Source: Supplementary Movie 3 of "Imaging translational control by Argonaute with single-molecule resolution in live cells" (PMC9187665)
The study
The authors built a reporter mRNA to which a chosen protein can be tethered in living human U2OS cells. They follow single mRNAs and test what tethering Argonaute2 (Ago2) does to their translation and their place in the cell.

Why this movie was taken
It is the long-term view of a cell loaded with the reporter and tetherable Ago2. Red: reporter mRNA (JF646 HaloTag-MCP on MS2 stem loops). Green: Cy3 anti-FLAG Fab, which binds the FLAG-tagged reporter protein; green at an mRNA spot means translation, and the finished protein (KDM5B) is nuclear. Blue: λN-EGFP-Ago2, which binds BoxB loops in the mRNA; free Ago2 gives a diffuse background. One merged panel, an image every 30 min, clock in hours after loading (4 to 16.5 h). Some frames may be repeated or carry an added arrow. The scale bar length is not given in the text available. Widefield inclined-light microscopy.

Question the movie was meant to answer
What happens over many hours to the number, size, brightness, colour and position of the mRNA and Ago2 spots?

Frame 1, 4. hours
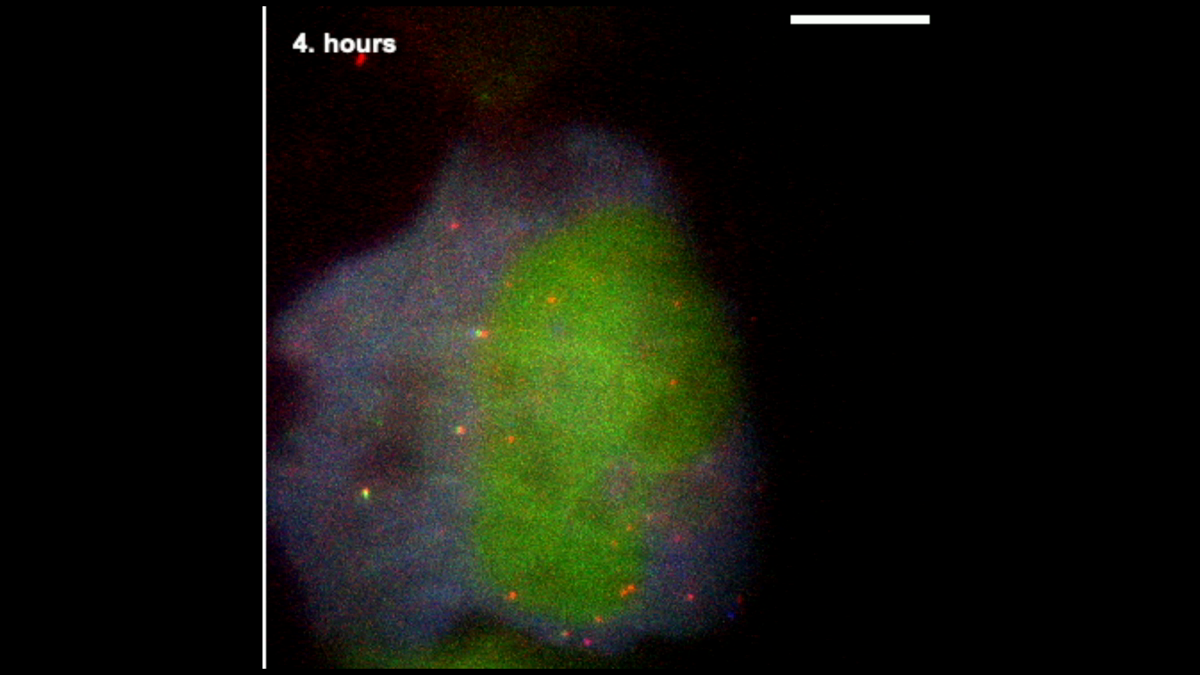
This human U2OS cell is transcribing a loaded reporter gene, exporting its mRNA and translating it while Argonaute2 is available to bind. Normally a microRNA guides Ago2 to its target, where partners such as TNRC6 proteins and the CCR4-NOT deadenylase repress translation and promote decay. Here the λN tag docks Ago2 on BoxB loops, bypassing the microRNA. MCP marks each mRNA, and anti-FLAG Fab binds nascent chains as they leave the ribosome, then stays on the finished KDM5B as it enters the nucleus. The movie asks what becomes of these mRNAs over hours.

At 4 h the reporter has already been translated: Fab fills the large, indented nucleus far above the cytoplasm, as expected for accumulated KDM5B, although free Fab may add to it. Ago2 is mostly diffuse in the cytoplasm, so much of it is probably unbound. The mRNAs are small, scattered spots, roughly twenty, without large clusters. A few cytoplasmic ones carry Fab and are probably still translating; one beside the nucleus also has Ago2, its signals slightly offset, perhaps by movement between exposures. Another near the lower cell edge carries Ago2 without obvious Fab, consistent with silencing. Spots over the nucleus could be nuclear transcripts or cytoplasmic mRNAs above or below it.

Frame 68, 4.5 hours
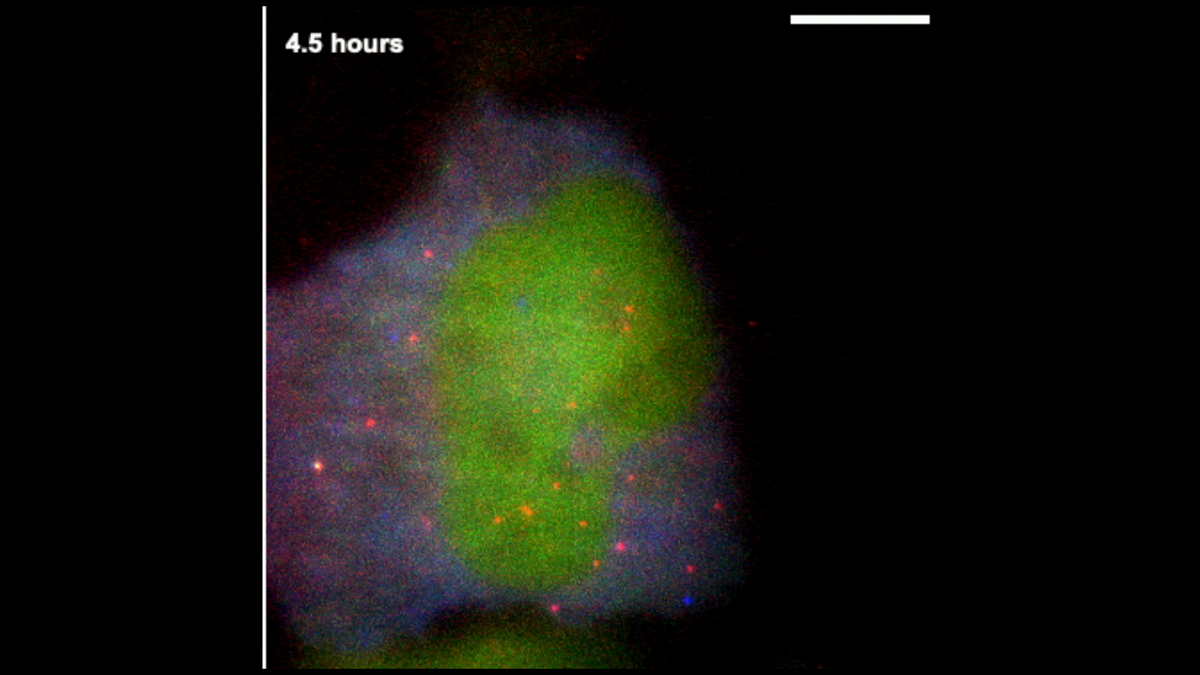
Over this half hour the cytoplasmic reporter mRNAs seem to shift from translated toward Ago2-bound. At 4 h about four carried clear Fab, and the authors' arrow singles out a different mRNA, in the lower cytoplasm, that has neither clear Fab nor much Ago2: an apparently silent molecule before any visible Ago2 gathers on it. Now only one spot far out in the cytoplasm is nearly white, so it probably holds mRNA, nascent protein and Ago2 together. Most others lack obvious Fab, and two brighter ones, beside the nucleus and at the lower cell edge, also carry Ago2. This fits repression after tethering, but translation also comes in bursts and individual mRNAs cannot be matched across 30 min, so loss of Fab from a given molecule is not shown.

The total remains roughly twenty small spots, so there is no sign yet of wholesale decay or large-scale clustering. A few Ago2 foci lack detectable mRNA, notably near the lower cell edge; they may be P-bodies, where Ago2 is known to concentrate. Nuclear Fab stays high, consistent with KDM5B retained from earlier translation, and the mRNAs over the nucleus are hard to score for translation against it.

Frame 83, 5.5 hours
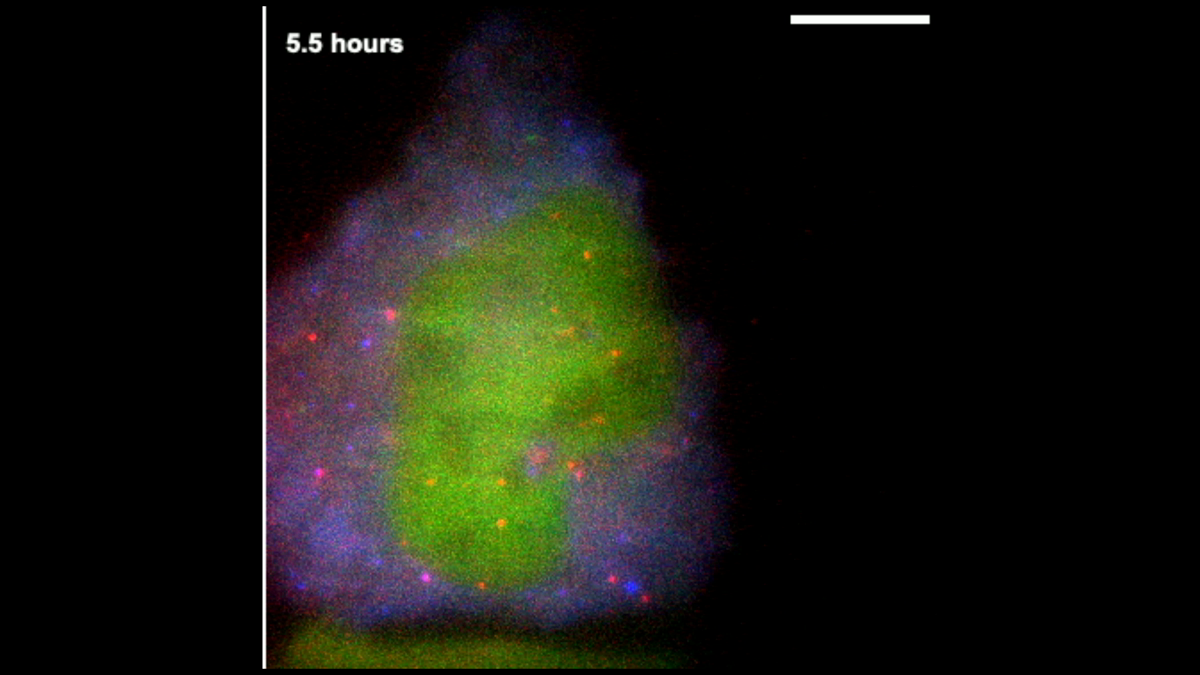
Ago2 is now gathering into foci: a dozen or more small ones dot the cytoplasm, most without detectable mRNA, where only a few stood out an hour ago. Ago2 is probably joining P-bodies or similar repressive assemblies, though rising expression or a focus shift could also reveal more of them. The largest, near the lower cell edge, has apparently lasted the hour and now sits between two mRNAs that have not merged with it.

The outer mRNA that carried all three signals at 4.5 h has a close counterpart at 5 and 5.5 h with strong Ago2 and no Fab above background, so it has probably stopped translating, although identity is uncertain. A second strongly Ago2-bound mRNA without Fab sits beside the lower nucleus. Translation had not ended everywhere: at 5 h one of a tight group of mRNAs over the lower nucleus carried bright Fab, probably in cytoplasm above or below it, and by 5.5 h that group had given way to a single Fab-poor spot. About twenty mRNA spots remain, so Ago2 binding has not yet brought net loss; new transcripts could offset decay. Meanwhile the cell extends its upper protrusion and the nucleus shifts, further weakening spot matching.

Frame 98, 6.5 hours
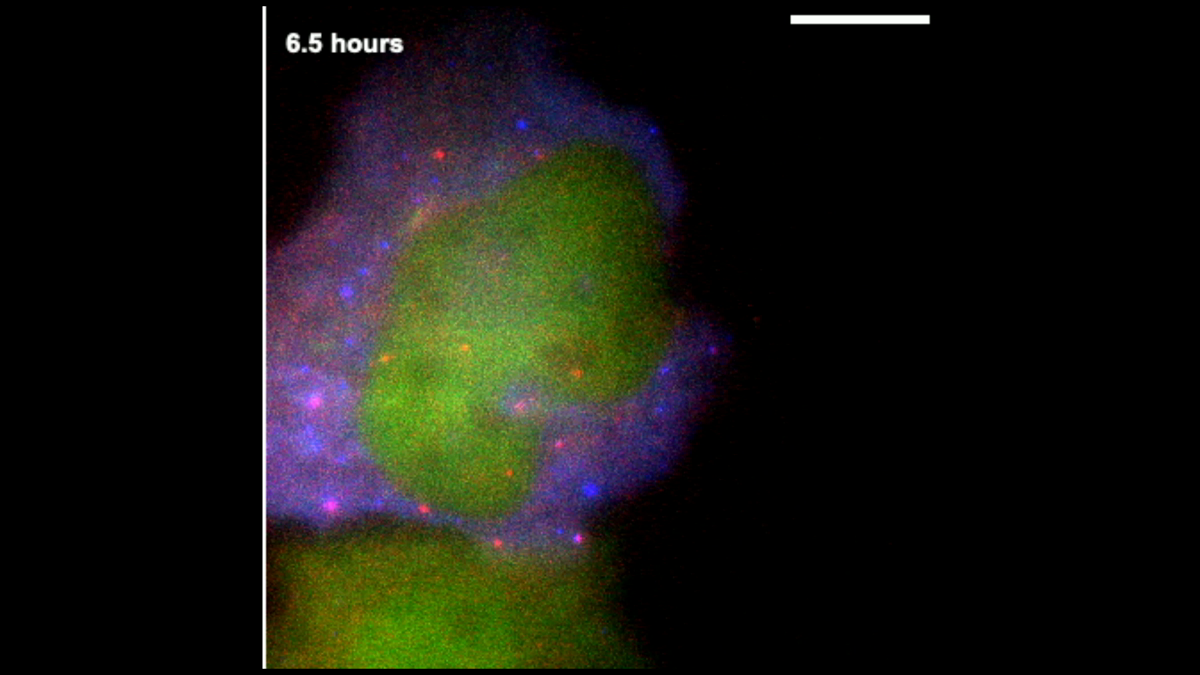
The cell now appears to be losing scattered reporter mRNA while Ago2 builds up on mRNAs that remain. About fourteen mRNA spots are left, down from roughly twenty, with the steepest drop over the nucleus (about ten to four). Decay after tethering, weaker transcription or a focus change could each explain this, and mRNAs gathering in one spot would also lower the count.

The clearest gain is near the lower cell edge, where an mRNA beside the largest Ago2 focus goes from little Ago2 at 5.5 h to several times more at 6.5 h while its mRNA signal stays level, as expected if Ago2 loads onto one existing complex. Two or three other cytoplasmic mRNAs carry strong Ago2; the outer pair look broader, which could mean shared assemblies but also slight defocus. No cytoplasmic mRNA has convincing Fab, consistent with little translation. Nuclear Fab is only about a tenth dimmer than at 5.5 h.

The largest Ago2 focus has probably persisted and still lacks mRNA, so Ago2 assemblies do not all capture the reporter. Meanwhile, a Fab-loaded neighbour with little detectable Ago2 advances as this cell's lower margin retracts.

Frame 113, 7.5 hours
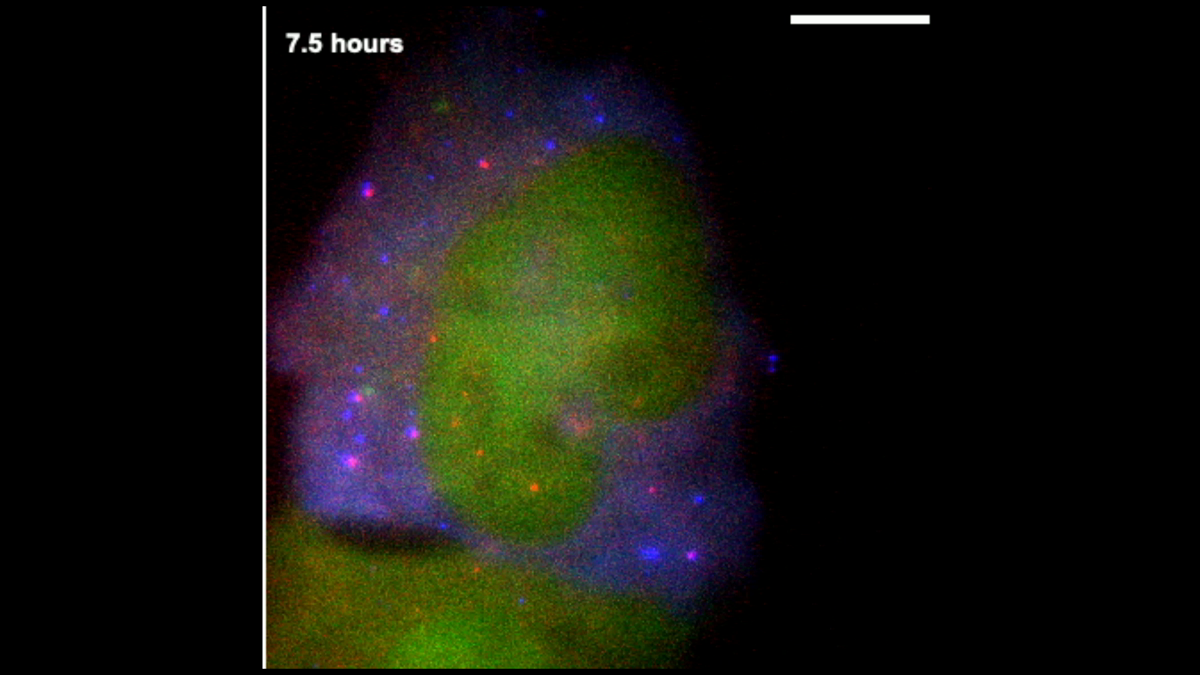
The surviving cytoplasmic reporter mRNA is now mostly held in Ago2 complexes that appear to outlast the hour. About five of seven cytoplasmic mRNA spots carry Ago2, and none has convincing Fab, consistent with continued repression. Three complexes beside the nucleus kept a similar arrangement from 7 to 7.5 h while drawing closer, so they are probably the same ones. Near the outer edge, an mRNA and an Ago2 focus that lay apart at 7 h now touch, perhaps docking, though movement between exposures could contribute.

Total mRNA holds at about thirteen spots, and those over the nucleus have risen again from four to about six, so the drop I read as loss at 6.5 h was partly fluctuation. The largest Ago2 focus has elongated, possibly two bodies meeting, yet still excludes the mRNA complex beside it. The cell has meanwhile shifted its nucleus and re-extended its lower margin.

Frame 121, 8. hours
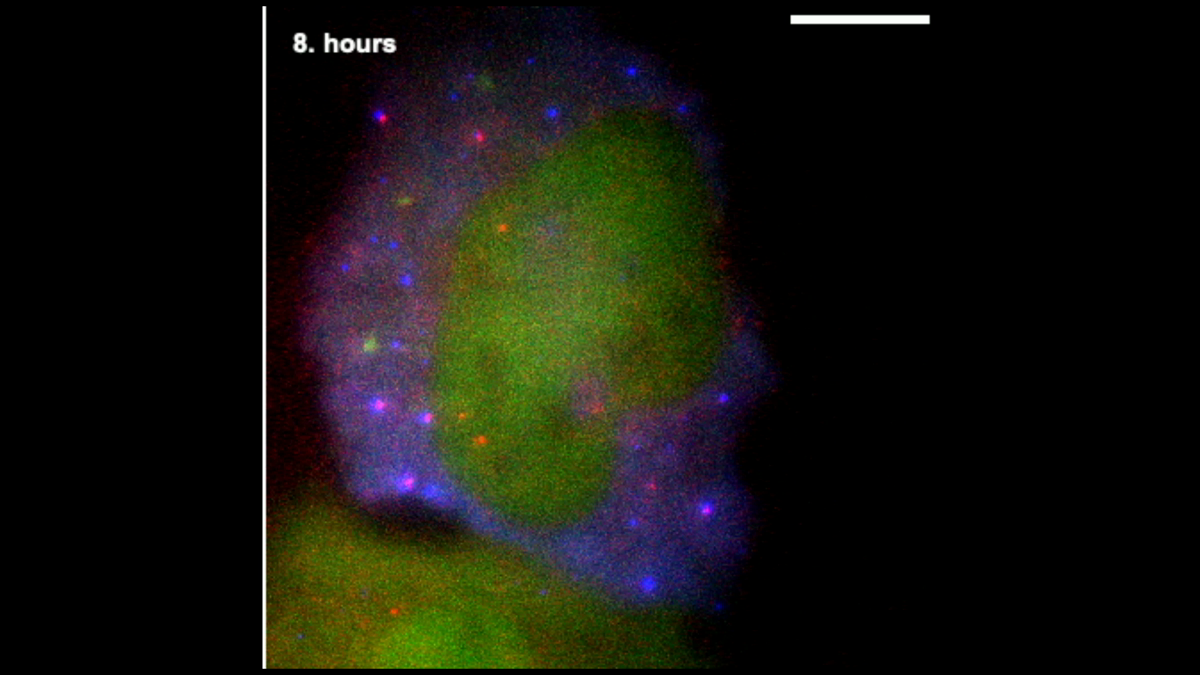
The cell keeps its silenced reporter mRNA in stable Ago2 assemblies while the smaller Ago2 foci around them probably coalesce. All seven cytoplasmic mRNA spots have likely counterparts from 7.5 h, five with Ago2; the outer-edge pair is still together, which supports a real association. The three complexes beside the nucleus rearrange as the cell changes shape: the upper two draw closer while the lowest moves away from the outer one. Fewer tiny Ago2 foci lie between them, and a broad one now sits against the lowest complex without detectable mRNA, consistent with fusion, though focus could contribute.

In the lower cytoplasm, the largest Ago2 focus is compact again and about twice as far from the neighbouring mRNA complex, which has gained roughly half as much Ago2 again. The large focus has not dimmed, so the new Ago2 more likely came from the cytoplasm or small foci than by transfer between them.

Fab patches in the cytoplasm lack mRNA, so they do not indicate translation. Fewer mRNAs lie over the nucleus (about four), within earlier fluctuation. The repeated same-direction mRNA-Ago2 offset now suggests imperfect channel alignment, although the larger offset at 4 h may still include movement.

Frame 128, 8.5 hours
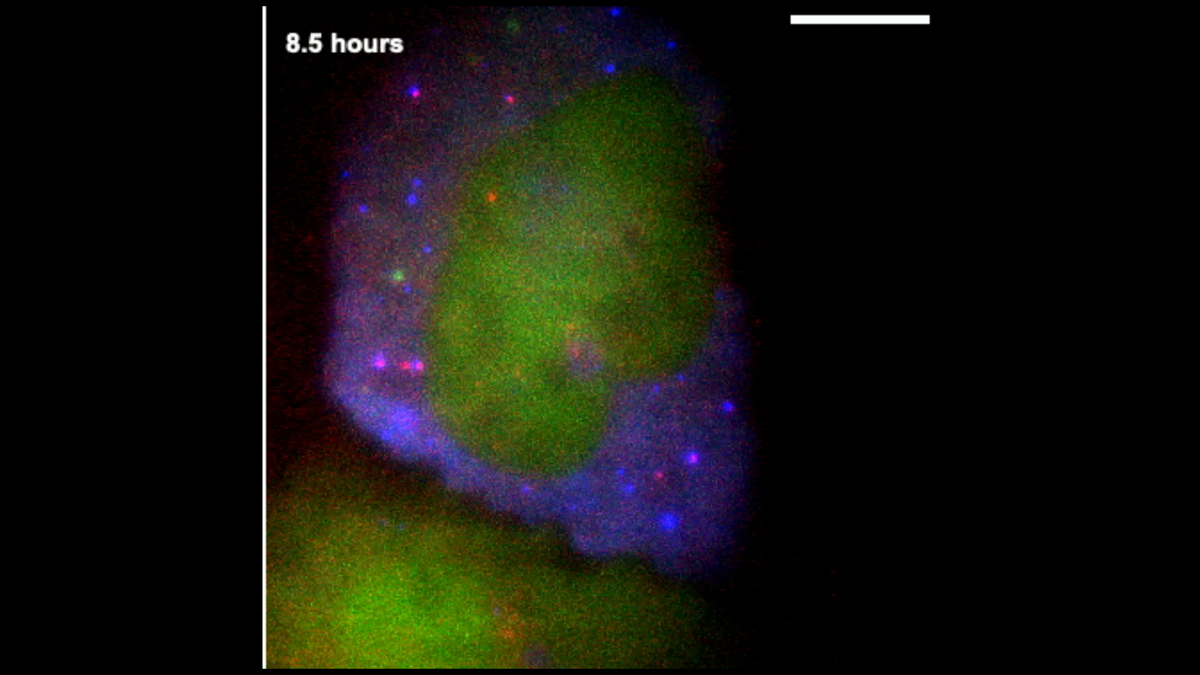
The cell still holds most of its reporter mRNA in long-lived, untranslated Ago2 complexes, but one is no longer resolvable. The outer-edge pair, now three checks old, overlaps more closely, and two of the three complexes beside the nucleus persist. The lowest one has been replaced by a broad Ago2 patch at the lower margin without a distinct mRNA spot. Fusion with the neighbouring focus followed by mRNA decay could produce this, but so could the thickened margin lifting the complex out of focus.

An mRNA with little Ago2 now touches the inner complex. It may be docking, and could be newly exported or displaced from the missing complex; nothing shows which. Clear mRNAs over the nucleus drop to about one, so loss there exceeds the last step, though focus may contribute.

The largest Ago2 focus and its mRNA-bearing neighbour draw closer without merging. No cytoplasmic mRNA has convincing Fab. Both cells shift together, so part of this displacement may be stage drift.

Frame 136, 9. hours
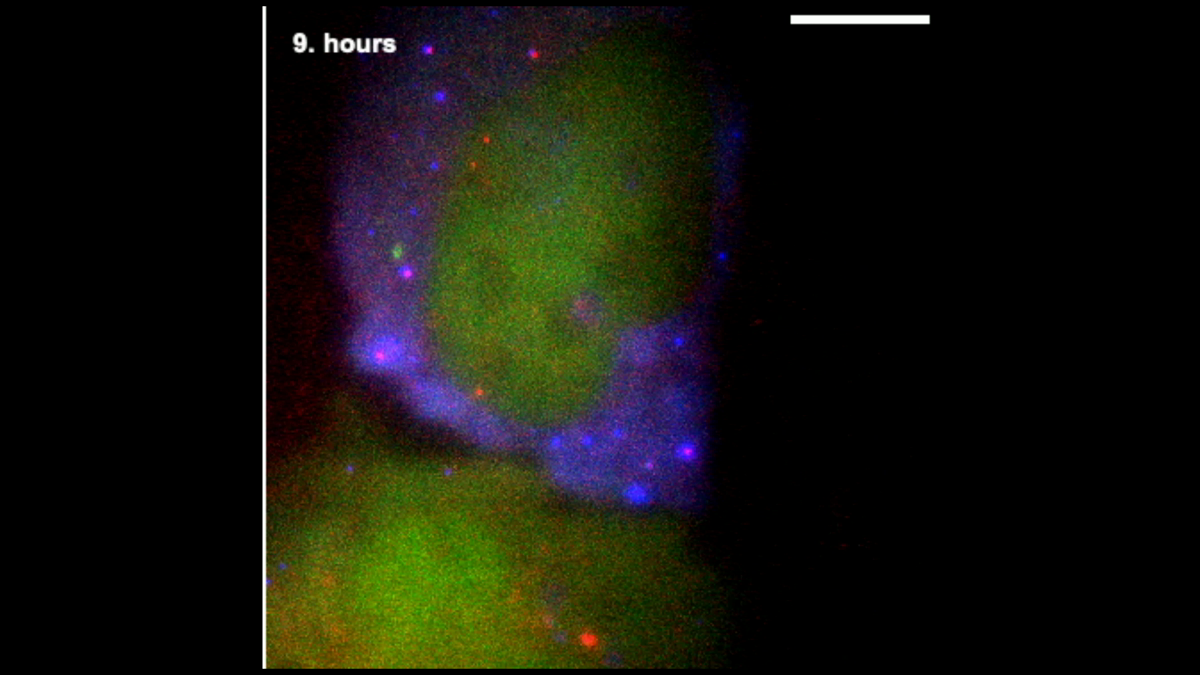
The cell keeps its reporter mRNA in repressed Ago2 complexes while its margin contracts, bringing material beside the nucleus together. One mRNA spot now lies inside the broad Ago2 patch at that margin. It could be the complex lost from view last time or the outer one drawn in, so my suggestion that mRNA there had decayed is weakened. Because the patch sits in bunched, thicker cytoplasm, it may be concentrated diffuse Ago2 rather than a fused body.

A single Ago2-bearing spot, probably the inner complex, lies higher beside the nucleus; no separate mRNA touches it, as expected if that mRNA docked, though the mRNA could have moved away or decayed. The outer-edge complex and the lower Ago2-mRNA complex persist. The lower one is brighter and broader in Ago2, but the largest Ago2 focus, still separate, broadens just as much, so a thickening margin may contribute alongside recruitment.

About nine mRNA spots remain, similar to 8.5 h, and none in the cytoplasm carries convincing Fab. Nuclear Fab is dimmer, but MCP over the nucleus dims with it while the neighbour's nuclear Fab does not, so focus or cell shape explains this better than less KDM5B. The bright mRNA body in the Ago2-poor neighbour probably came into view as both cells shifted.

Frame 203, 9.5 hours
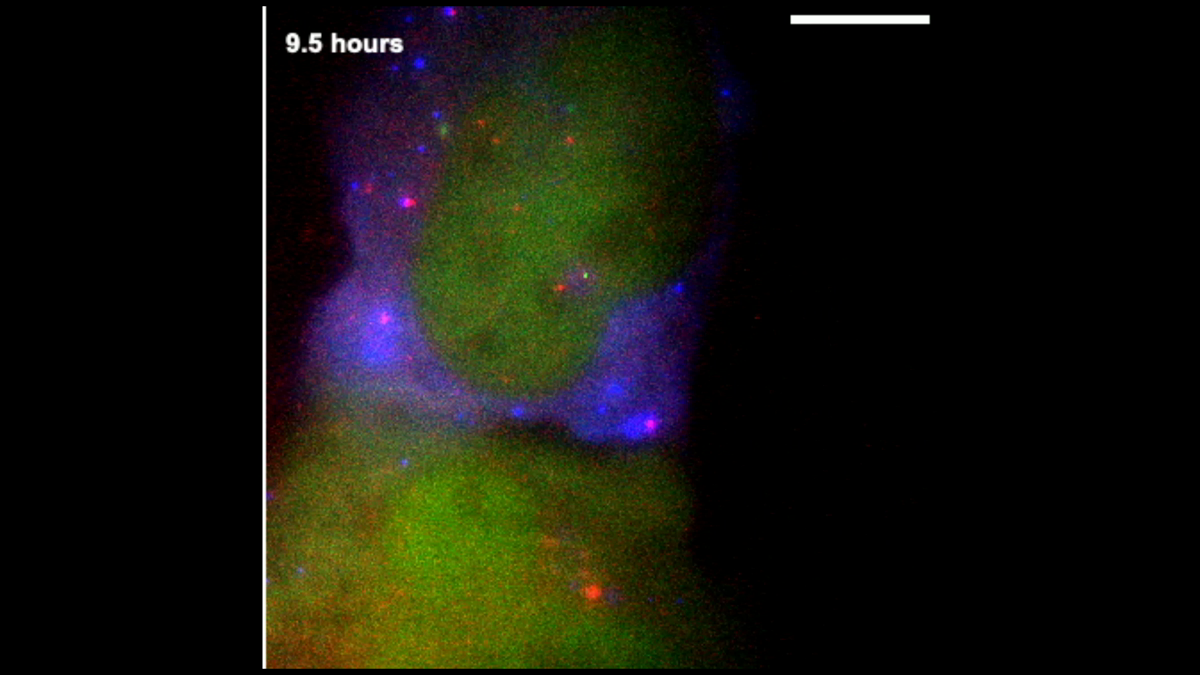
The arrowed Ago2-mRNA complex has now met the largest Ago2 focus, after hours of the two sitting nearby without merging. They are now one elongated Ago2 body, about as large as the two combined, with mRNA at its outer end. The mRNA has not spread through it, so this is probably docking or early fusion of two assemblies; the retracting margin may have pushed them together, and overlap in depth is possible. The mRNA spot of the body is about 1.4 times as bright as the complex was at 9 h, and the faint, Ago2-bearing mRNA that lay between them is no longer separate. It may therefore have joined too, although decay or loss of focus cannot be excluded. Nearby, fewer but broader Ago2 foci also fit coalescence.

The inner complex persists with brighter mRNA, as expected if it gained molecules, although a single image cannot show a lasting gain. In the bunched cytoplasm, mRNA now lies at the edge of the Ago2 patch, supporting concentrated diffuse Ago2 there.

About ten mRNAs remain, including roughly five over the nucleus, so transcription may continue. A pinpoint Fab signal at the nuclear indentation lies apart from its neighbouring mRNA, so translation there is unproven.

